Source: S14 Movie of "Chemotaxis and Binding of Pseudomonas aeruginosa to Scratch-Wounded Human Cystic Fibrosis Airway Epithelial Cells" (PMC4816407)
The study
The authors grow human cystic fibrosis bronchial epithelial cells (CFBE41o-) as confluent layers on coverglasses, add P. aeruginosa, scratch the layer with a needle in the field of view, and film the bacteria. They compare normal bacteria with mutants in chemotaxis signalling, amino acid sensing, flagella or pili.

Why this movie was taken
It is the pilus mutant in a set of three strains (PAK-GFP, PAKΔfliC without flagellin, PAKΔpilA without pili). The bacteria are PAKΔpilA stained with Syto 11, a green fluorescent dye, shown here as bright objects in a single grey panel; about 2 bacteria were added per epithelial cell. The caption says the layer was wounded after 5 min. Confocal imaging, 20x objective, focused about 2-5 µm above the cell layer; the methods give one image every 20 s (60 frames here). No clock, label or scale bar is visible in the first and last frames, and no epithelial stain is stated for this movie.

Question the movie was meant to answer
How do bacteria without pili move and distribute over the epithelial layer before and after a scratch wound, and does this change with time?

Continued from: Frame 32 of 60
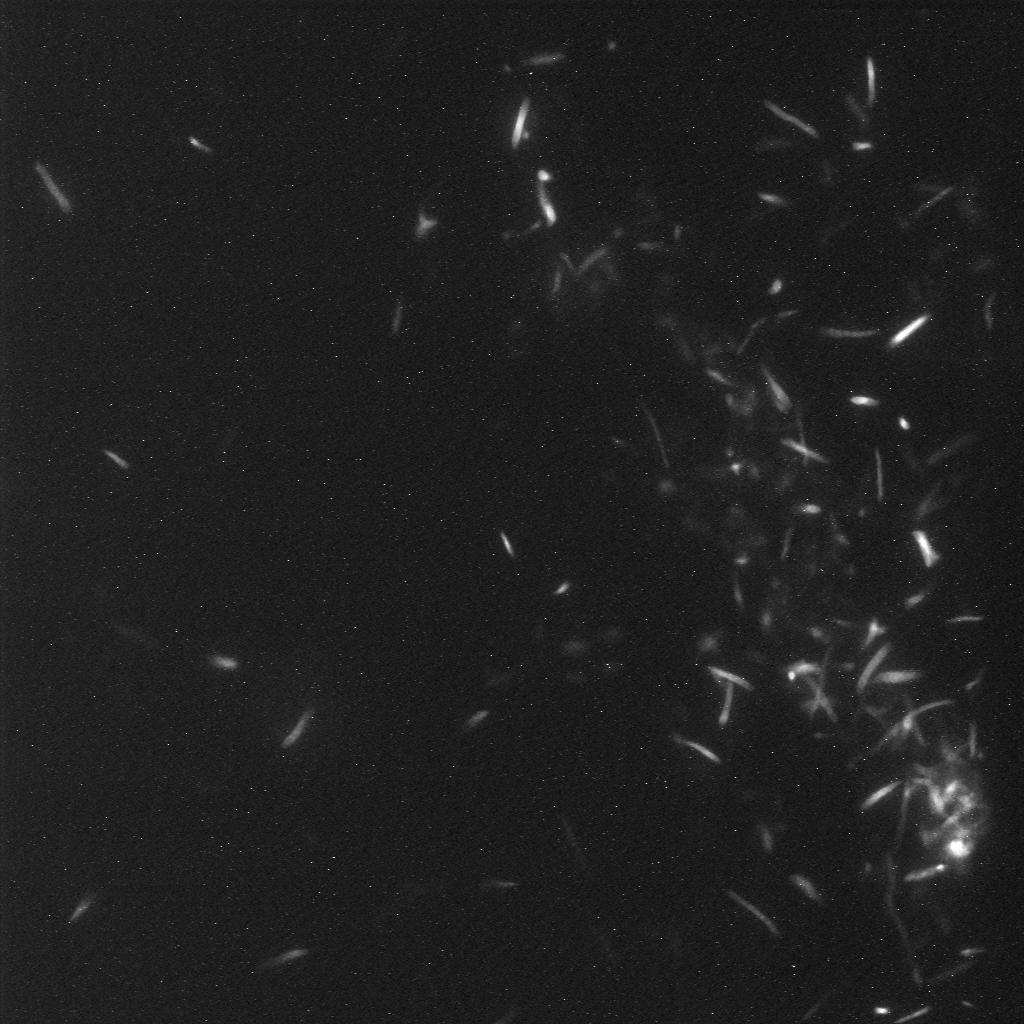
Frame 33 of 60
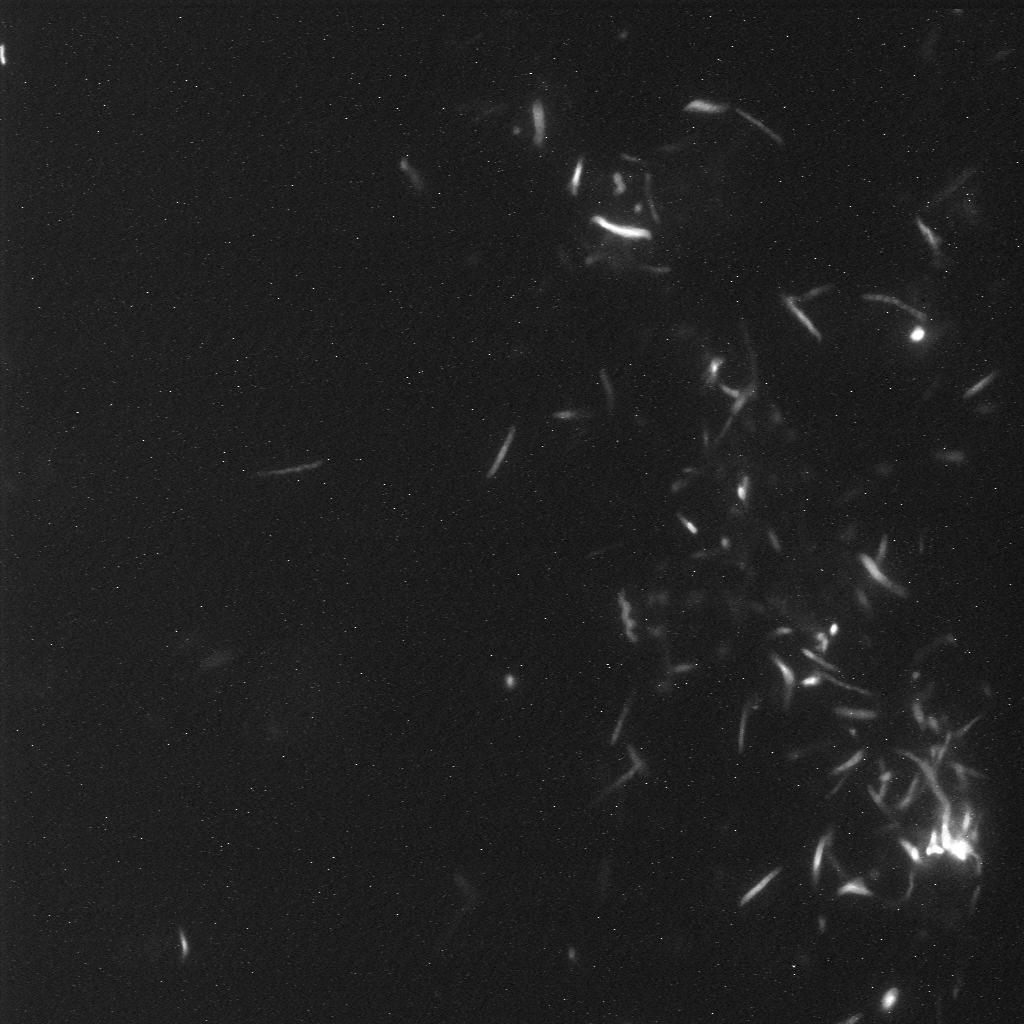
The pilus mutants now pack into a tighter focus within the edge hotspot. The bright mass holds its place for a second frame but changes from rounded to irregular, and several bright bodies appear beside it in a short row, while much of the tangle that lay just above has cleared. At least one long track brightens toward the mass, as expected if a swimmer slowed there, although a still image cannot tell arrival from departure.

This rapid reshaping favours live bacteria pausing or being caught over a single stained, dying nucleus, though released DNA could still add signal. The row's shared lower border might follow the edge of a damaged cell, but that is a guess, since the epithelium is unseen.

In the second patch, swimmers still leave bent tracks and most dim bodies cannot be matched, so lasting attachment there is unsupported. One wavy path suggests a wobbling swimmer. The far side remains sparse.

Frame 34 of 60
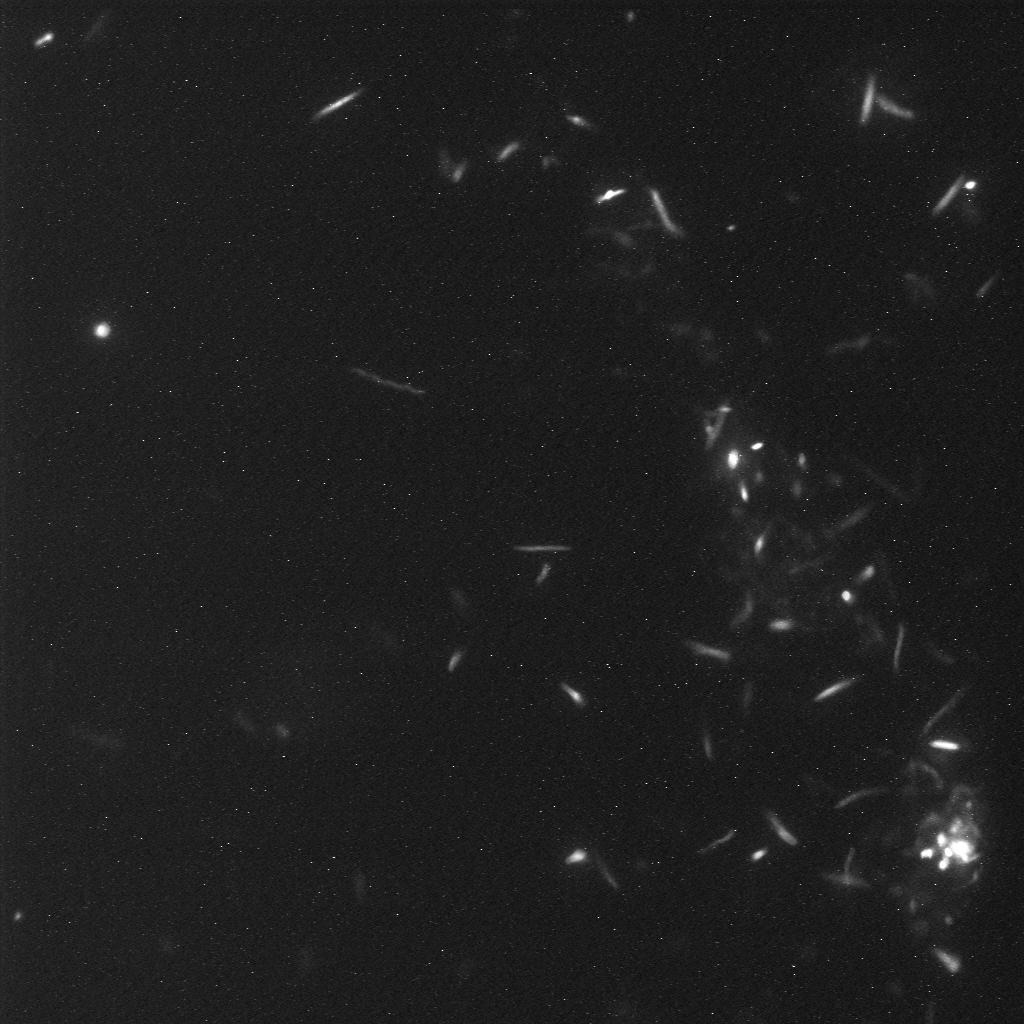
The pilus mutants at the edge hotspot now look more held than passing. The bright mass keeps its place for a third frame, while the row beside it has become a cluster of separate, compact bodies, and the long tracks that led in are gone. Bacteria that stay nearly still while the image is collected would look like this, so slowing or capture without pili is now better supported. The bodies have still rearranged within 20 s, so not all are firmly attached. One now lies below the row's former lower border, which weakens my guess that the border traced a cell edge.

Faint, curved haze around the cluster could be slow or out-of-focus bacteria, or dye on a damaged cell.

In the second patch, long tracks have thinned, but bright, compact bodies have increased from about six to nine, so some visitors there are probably slowing too. Only one, near its upper margin, stays almost in place, possibly a held bacterium. The far side gains a few swimmers yet remains sparse.

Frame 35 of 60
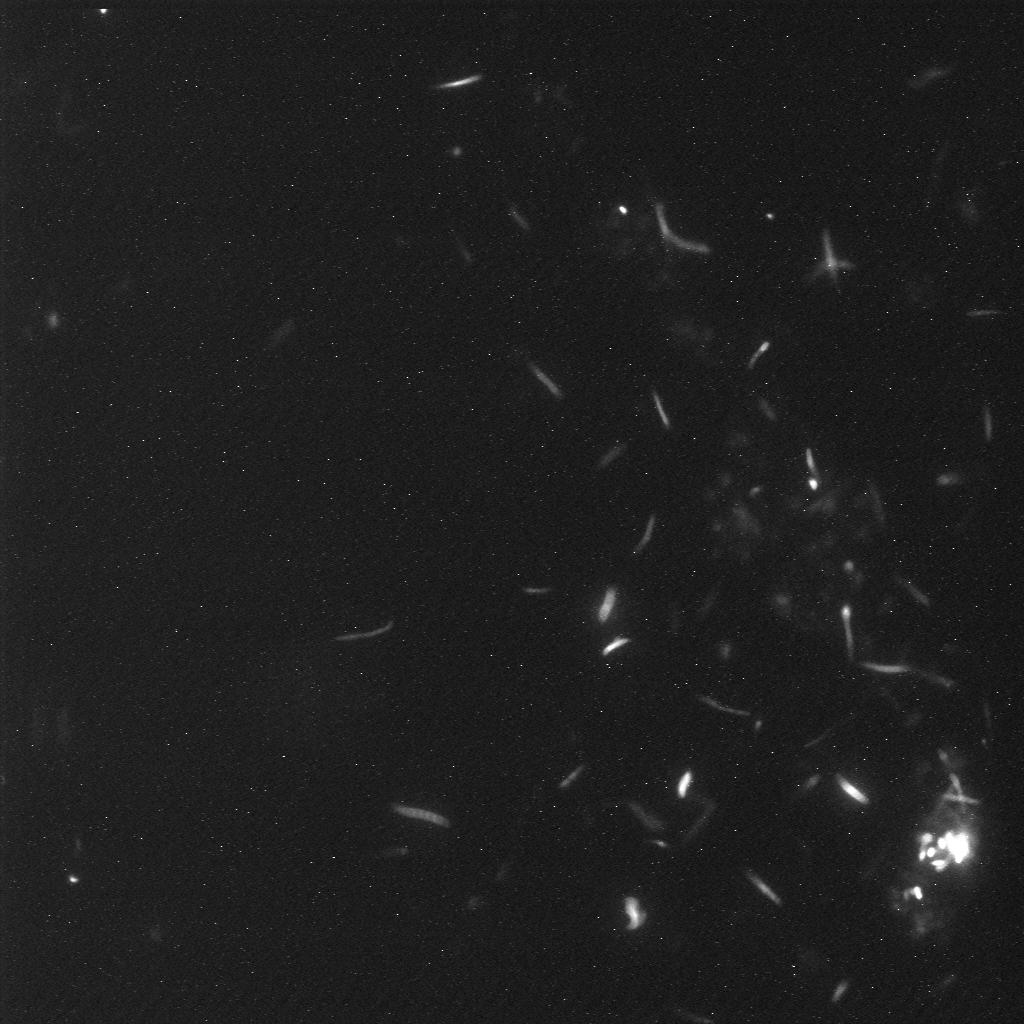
The edge hotspot keeps adding pilus mutants, so accumulation there is outpacing loss. The bright mass holds its place for a fourth frame and grows, and about five compact bodies now sit beside it. A further bright pair has appeared a short distance away, where only dim signal lay before. The satellite bodies have rearranged again within 20 s, which fits bacteria slowing, pausing or being loosely held, probably near leaking cells, more than firm attachment. Crossing tracks just above show that swimmers still reach the area. The diffuse glow around the mass could be bacteria out of focus or stained DNA from a damaged cell.

In the second patch, the small body I took as possibly held is no longer in place, so it was at most a brief pause. Mostly blurred bodies remain, while two bright spots with trailing tracks nearby look like swimmers stopping or starting during exposure. The far side stays sparse.

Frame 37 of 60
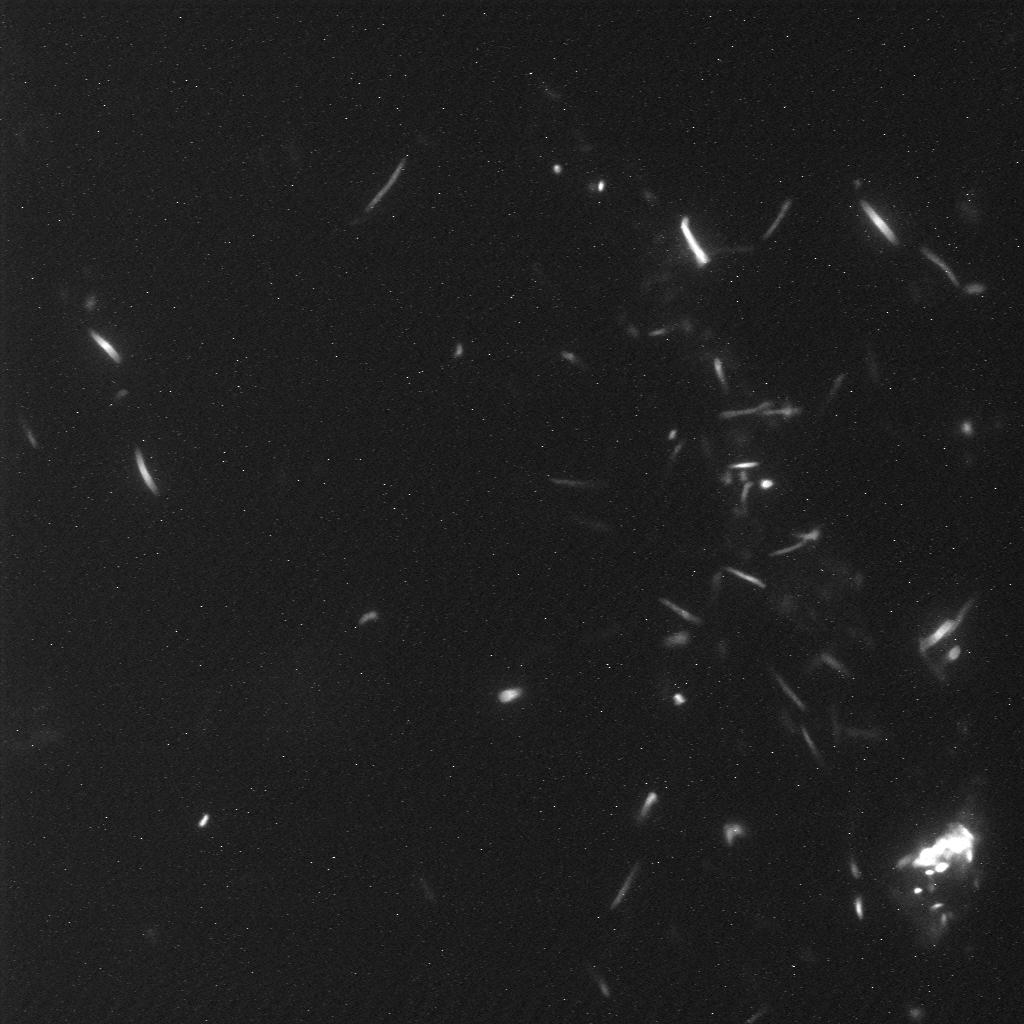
The pilus mutants at the edge hotspot pass through a burst of traffic, and the bright mass then spreads into an irregular, slanting band. At 20 s, short and crossing tracks crowd just above the mass; by 40 s that tangle has cleared and the band extends over ground where separate bodies sat before. Arriving swimmers slowing and joining held neighbours would explain this, but some probably left, and saturated signal prevents counting. The mass has now lasted six frames while changing shape, so live bacteria retained without pili remain the best reading, probably near leaking cells. Satellite bodies still rearrange, so their hold looks loose.

In the second patch, swimmers briefly bunch as short bodies, then leave more streaks, which suggests continued visits without retention. Faint bodies recur along a loose diagonal from this patch away from the hotspot, possibly along a wound border, though that is a guess. A few swimmers cross the far side, which stays sparse.

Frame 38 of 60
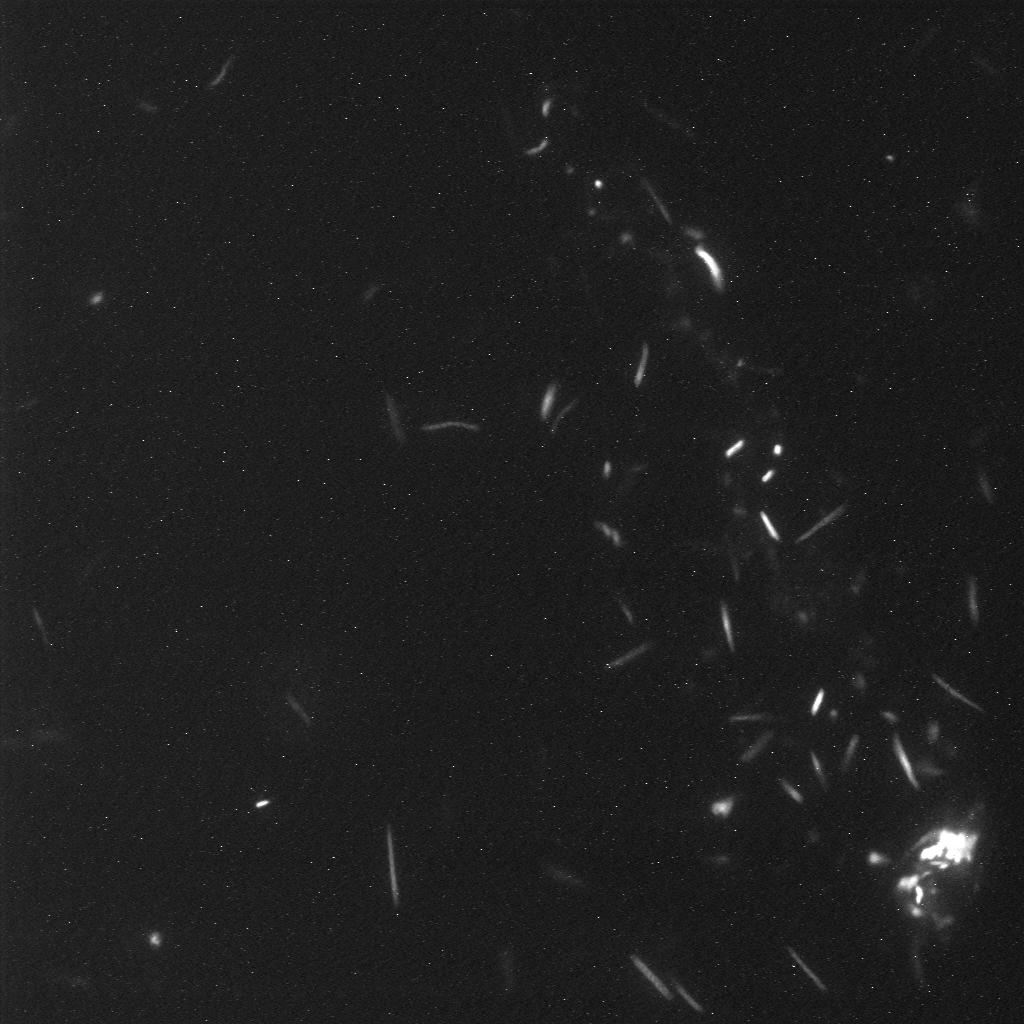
The pilus mutants at the edge hotspot reshuffle without dispersing. The mass keeps its place but draws back from a slanting band into a compact block with a ragged lower edge, and a blurred clump and a bent, bright body now sit just beyond it. Bacteria at the margin probably detach and resettle within 20 s while a core stays, so the hold without pili still looks loose. Saturation hides whether the total changed.

Swimmers now cluster on the approach between the second patch and the hotspot, as short streaks in mixed directions. That fits cells turning often near a source, probably leaking epithelium, better than one flow carrying them in.

Faint bodies still dot the diagonal beyond the second patch, and one compact spot there stays almost exactly in place, possibly a held bacterium or stained debris. This modestly supports my guess of a wound border, though the wound is unseen. The second patch has several bright, short bodies, but few match the previous frame. The far side remains sparse.

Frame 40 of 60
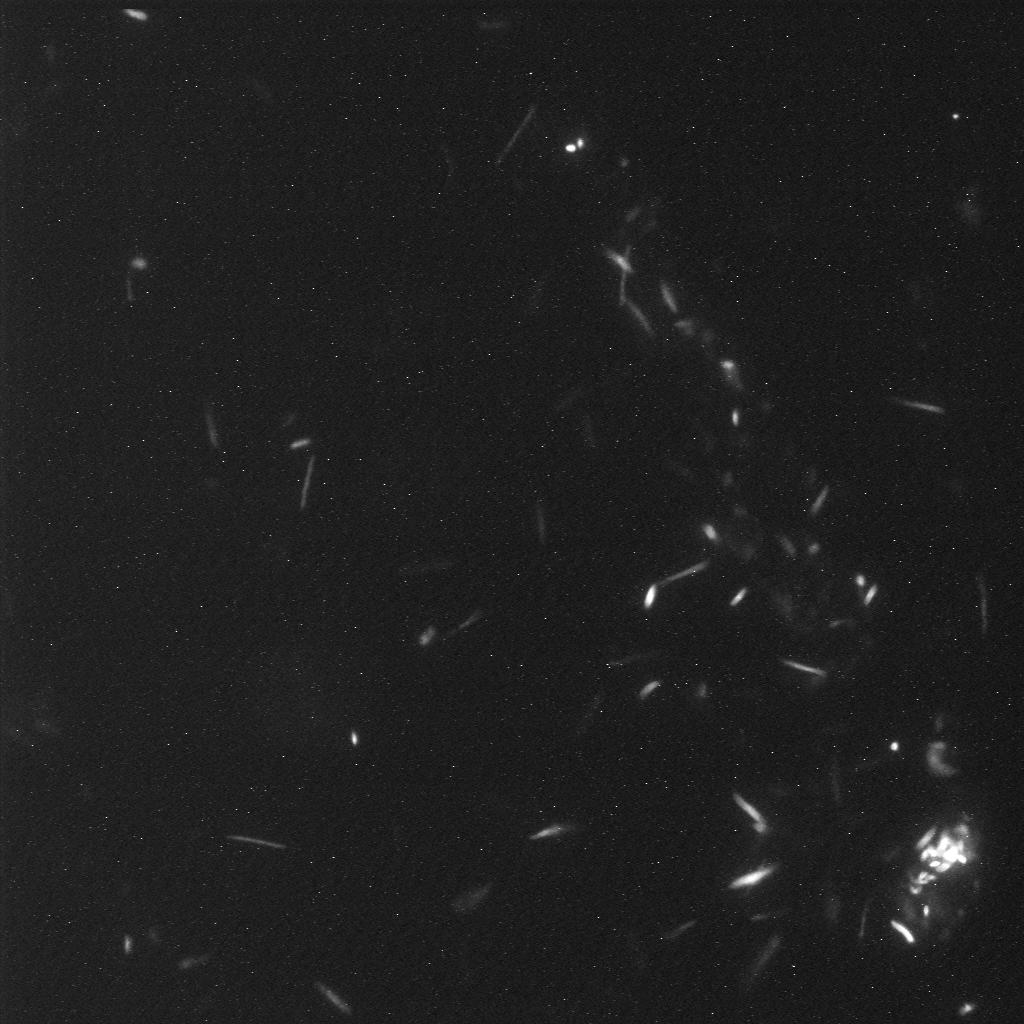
The bright mass at the edge hotspot now resolves into separate pilus mutants, which strengthens the case for a loosely held bacterial crowd over a single stained nucleus. Within 20 s it opens into a slanting row of compact bodies, and by 40 s these have regrouped into a looser cluster of short rods lying at different angles. The site persists while its occupants rearrange, so bacteria probably pause, turn and shift near a leaking cell without firm attachment. Less signal is saturated, so some may have left or sunk out of focus.

The approach from the second patch has thinned, although a few swimmers still turn there. Bacteria and short tracks instead line the diagonal beyond that patch more clearly, its third consecutive appearance, which further supports a strip of damaged epithelium as the attractant source. Bacteria there still exchange quickly: the compact spot I called possibly held is no longer in place. The far side has scattered swimmers but no gathering.

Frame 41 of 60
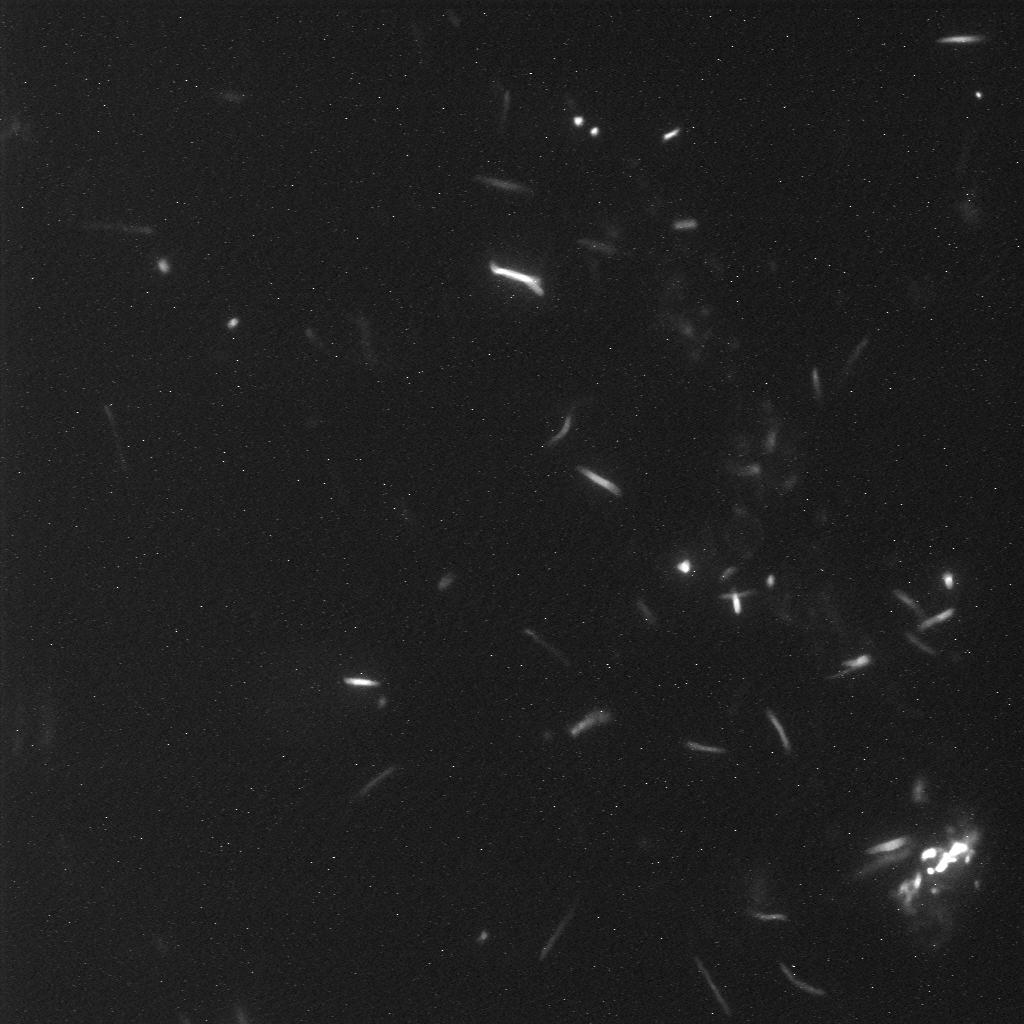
The pilus mutants at the edge hotspot rearrange again without leaving it. Within 20 s the loose cluster of short rods becomes a slanting chain of bright, compact bodies, with a blurred clump just beyond. Two broad, parallel streaks now lie beside it, probably swimmers slightly out of focus, though their direction cannot be read. Bacteria appear to pause and pack near this site, probably beside leaking cells, while still exchanging places.

Along the diagonal, the bright bacteria that lined it have nearly all gone, so that alignment was brief and supported a damaged strip less strongly than I suggested. Dim, blurred signal remains along much of it, and a faint rounded outline near the second patch keeps its position. This outline fits dye taken up by a damaged epithelial cell better than a swimmer, but that is a guess.

Swimmers still turn and cross around the second patch without settling, and the far side stays sparse.

